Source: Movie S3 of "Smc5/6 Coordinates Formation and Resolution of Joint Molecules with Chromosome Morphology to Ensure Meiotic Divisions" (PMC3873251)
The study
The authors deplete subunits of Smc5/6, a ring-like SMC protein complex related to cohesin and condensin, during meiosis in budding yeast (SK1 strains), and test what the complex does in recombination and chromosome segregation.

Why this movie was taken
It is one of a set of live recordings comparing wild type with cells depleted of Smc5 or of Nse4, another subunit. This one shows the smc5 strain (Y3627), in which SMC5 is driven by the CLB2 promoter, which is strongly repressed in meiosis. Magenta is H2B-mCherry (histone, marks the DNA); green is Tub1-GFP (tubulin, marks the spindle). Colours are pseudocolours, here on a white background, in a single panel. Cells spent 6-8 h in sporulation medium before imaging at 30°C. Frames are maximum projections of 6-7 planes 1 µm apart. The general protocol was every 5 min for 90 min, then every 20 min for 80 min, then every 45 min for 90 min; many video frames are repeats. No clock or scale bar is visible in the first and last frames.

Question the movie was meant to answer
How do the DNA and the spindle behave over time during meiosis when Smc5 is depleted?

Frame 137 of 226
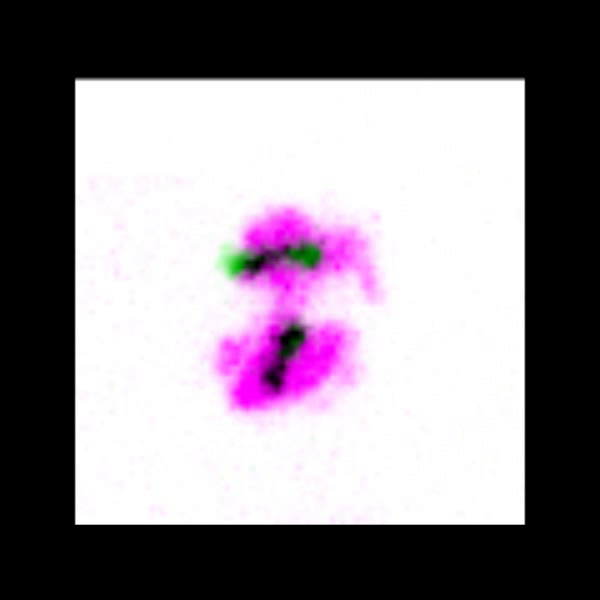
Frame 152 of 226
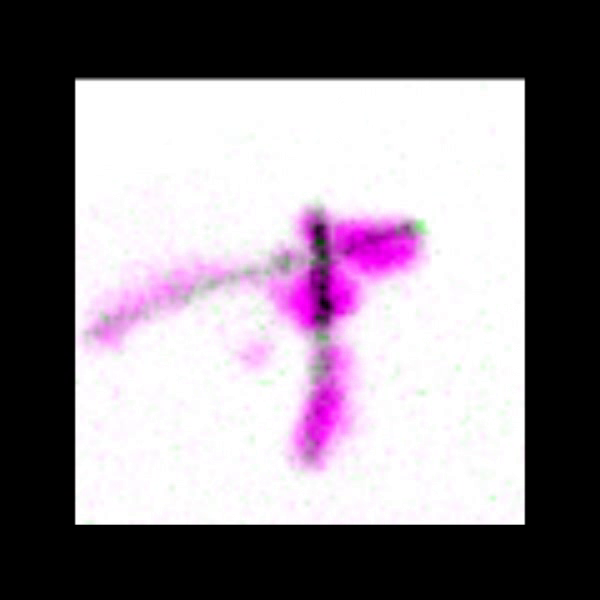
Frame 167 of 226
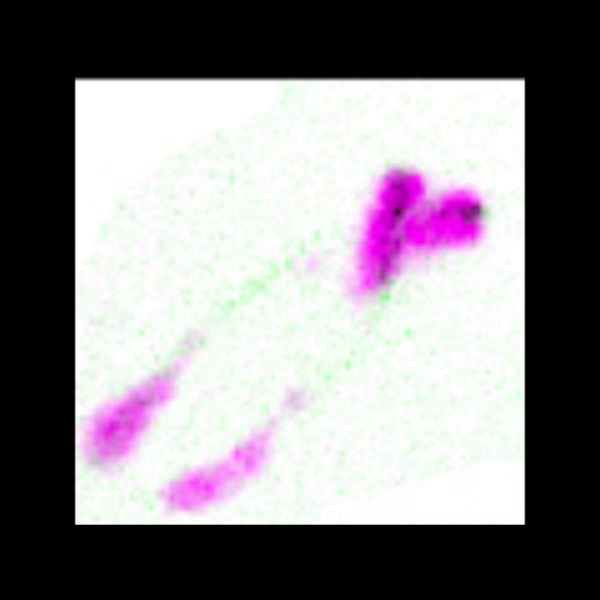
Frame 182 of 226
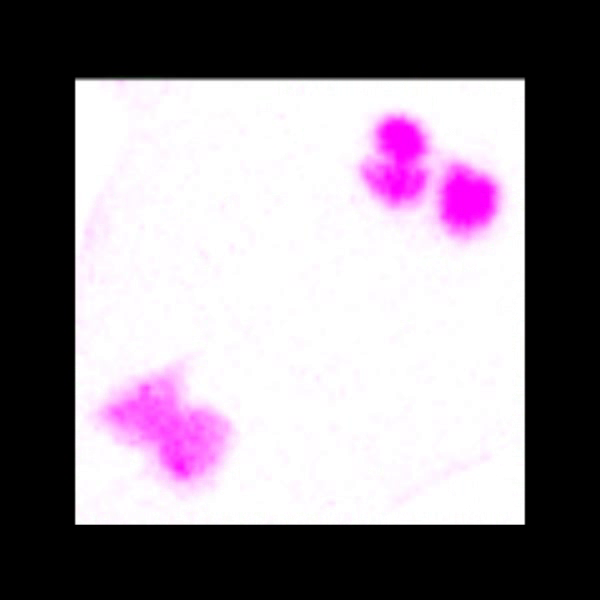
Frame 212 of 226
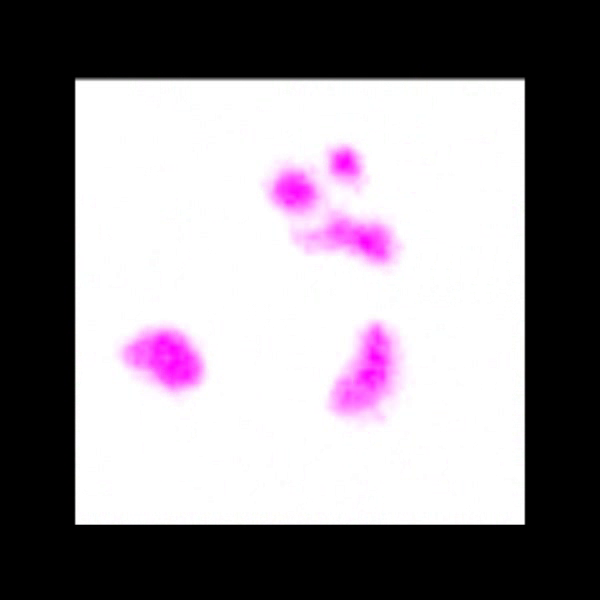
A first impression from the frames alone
A small fifth chromatin body appears where a two-lobed mass lay after meiosis II. Seen: at 182 the denser end holds a mass with a compact round lobe and a looser lobe, beside a separate larger mass. In the last two images (199 and 212) that end holds three bodies, one about half the area of its round neighbour, so the cell has five. Known: two divisions should leave four nuclei, and the wild-type cell of the set ended with four. Inference: lagging chromatin held by unresolved joints may have been pinched off as a nuclear fragment. Yeast's discarded fifth compartment, which can carry histone, is a serious alternative. Persistence across two images argues against chance overlap, but the body cannot be traced through the sparse sampling.

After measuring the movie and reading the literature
Extra DNA fragment after faulty yeast meiosis
One yeast cell depleted of Smc5 ends its recorded meiosis with five separate histone-marked bodies instead of four, and the paper's own figure already puts an arrowhead for fragmentation or micronuclei beside the small extra one.

The tests that would give this body a cause cannot be run here: there is no membrane, nucleolar or chromosome tag, and each H2B movie shows one cell. What follows is about a single smc5 cell.

After two meiotic divisions a yeast cell should hold four nuclei. This cell shows five histone-marked bodies in its last two distinct images. That is 1 of 2 smc5 cells filmed, 0 of 1 nse4 cell and 0 of 1 wild-type cell. The small body is 0.50 and 0.55 of its round neighbour's area. In the first image the five stay apart at all thresholds from 10 to 120; in the second only at 40 and above, as blur joins them lower down. The same method finds the visible small detached bit in the other smc5 movie, and none in wild type beyond a neighbour at the edge. The observation holds.

Its origin does not. Between frames 182 and 197 the lower mass becomes two distant bodies and the upper end's share of signal falls from 61% to 37%. Images were projected and levels adjusted by hand. The body cannot be traced to the two-lobed mass, and a smaller bit at frame 152 cannot be linked to it.

The paper already shows this. Movie S3 is the third row of Figure 2E, whose last fluorescence panel is the frame-197 image, with an arrowhead beside the small body. The legend reads fragmentation/micronuclei, and the text reports micronuclei or fragmented nuclei. Fragmented nuclei were also reported in smc6-9 cells (PMC3120815). Nothing new remains beyond sizes and counts.

The best explanation is the authors' own, at about 70%. That unresolved joints caused this body is untested; the paper shows only that the general separation defect needs Spo11. Evidence against a lasting fragment: the 24-hour panel of this row shows two clear bodies in spores and no separate small one, though it is a crop and may miss it. The discarded fifth compartment (about 10%) also fits that, but histone there is reported predominantly in aged cells (PMC6711709). A very small nucleus (about 13%) or an artefact (about 7%) are the other rivals.

Two side notes: 2:00 is printed on two different images, and five spaced bodies sit poorly with the statement that none of 30 cells stably separated their DNA. Neither adds novelty.

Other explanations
(1) A very small meiotic product, with the two-lobed elongated neighbour being the abnormal body: about 13%. For: two lobes at frame 197; uneven segregation is expected in this mutant. Against: five objects still remain. (2) Histone-marked material in the discarded fifth nuclear compartment: about 10%. For: PMC6711709 reports some Htb1-mCherry set apart at meiosis II and later eliminated; no separate small body is visible in the 24:00 panel, which fits but does not show loss. Against: there it is predominantly in aged cells and co-localizes with sequestered nucleoli; this cell's age is unknown, and most cells in a culture are young (established knowledge). 0 of 1 wild-type cell here shows it, too few to exclude. (3) Projection, neighbouring cell, display or marker artefact: about 7%. Against: two independent images and a wide threshold range. The strain also carries Pds1-tdTomato, a possible but unlikely source of a compact late body (inference).

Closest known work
Nearest: PMC3873251 (source, passages and figures opened): same cell, same image, marked as fragmentation/micronuclei; nothing is left as new except counts and sizes. PMC3120815 (opened at passages): some smc6-9 cells show partial divisions with fragmented nuclei; fixed cells, different allele. PMC3820751 (opened at passages): Smc5/6 mutants, mainly one DNA mass outside four empty spores; no fragment reported in the passages returned. PMC3873250 (opened at passages): smc6-56 block in nuclear division with persistent joint molecules. PMC6711709 (opened at passages): discarded fifth compartment with some histone, predominantly aged cells; differs in strain and cause.

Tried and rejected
Tracing the body back by watershed from 167 to 197: fails, signal shares and layout change. Brightness as DNA content: rejected, because of clipping, projection and manual level changes. Counting repeated frames as persistence: rejected, two images only. Linking it to the bit at frame 152: untraceable, and that bit is lost at threshold 80. Threshold counts of five in wild type: at frame 152 they include an edge-cut neighbour, and at frame 122 trailing anaphase II chromatin. Using the 24:00 panel to place the body inside or outside a spore: not possible, no separate small body visible.

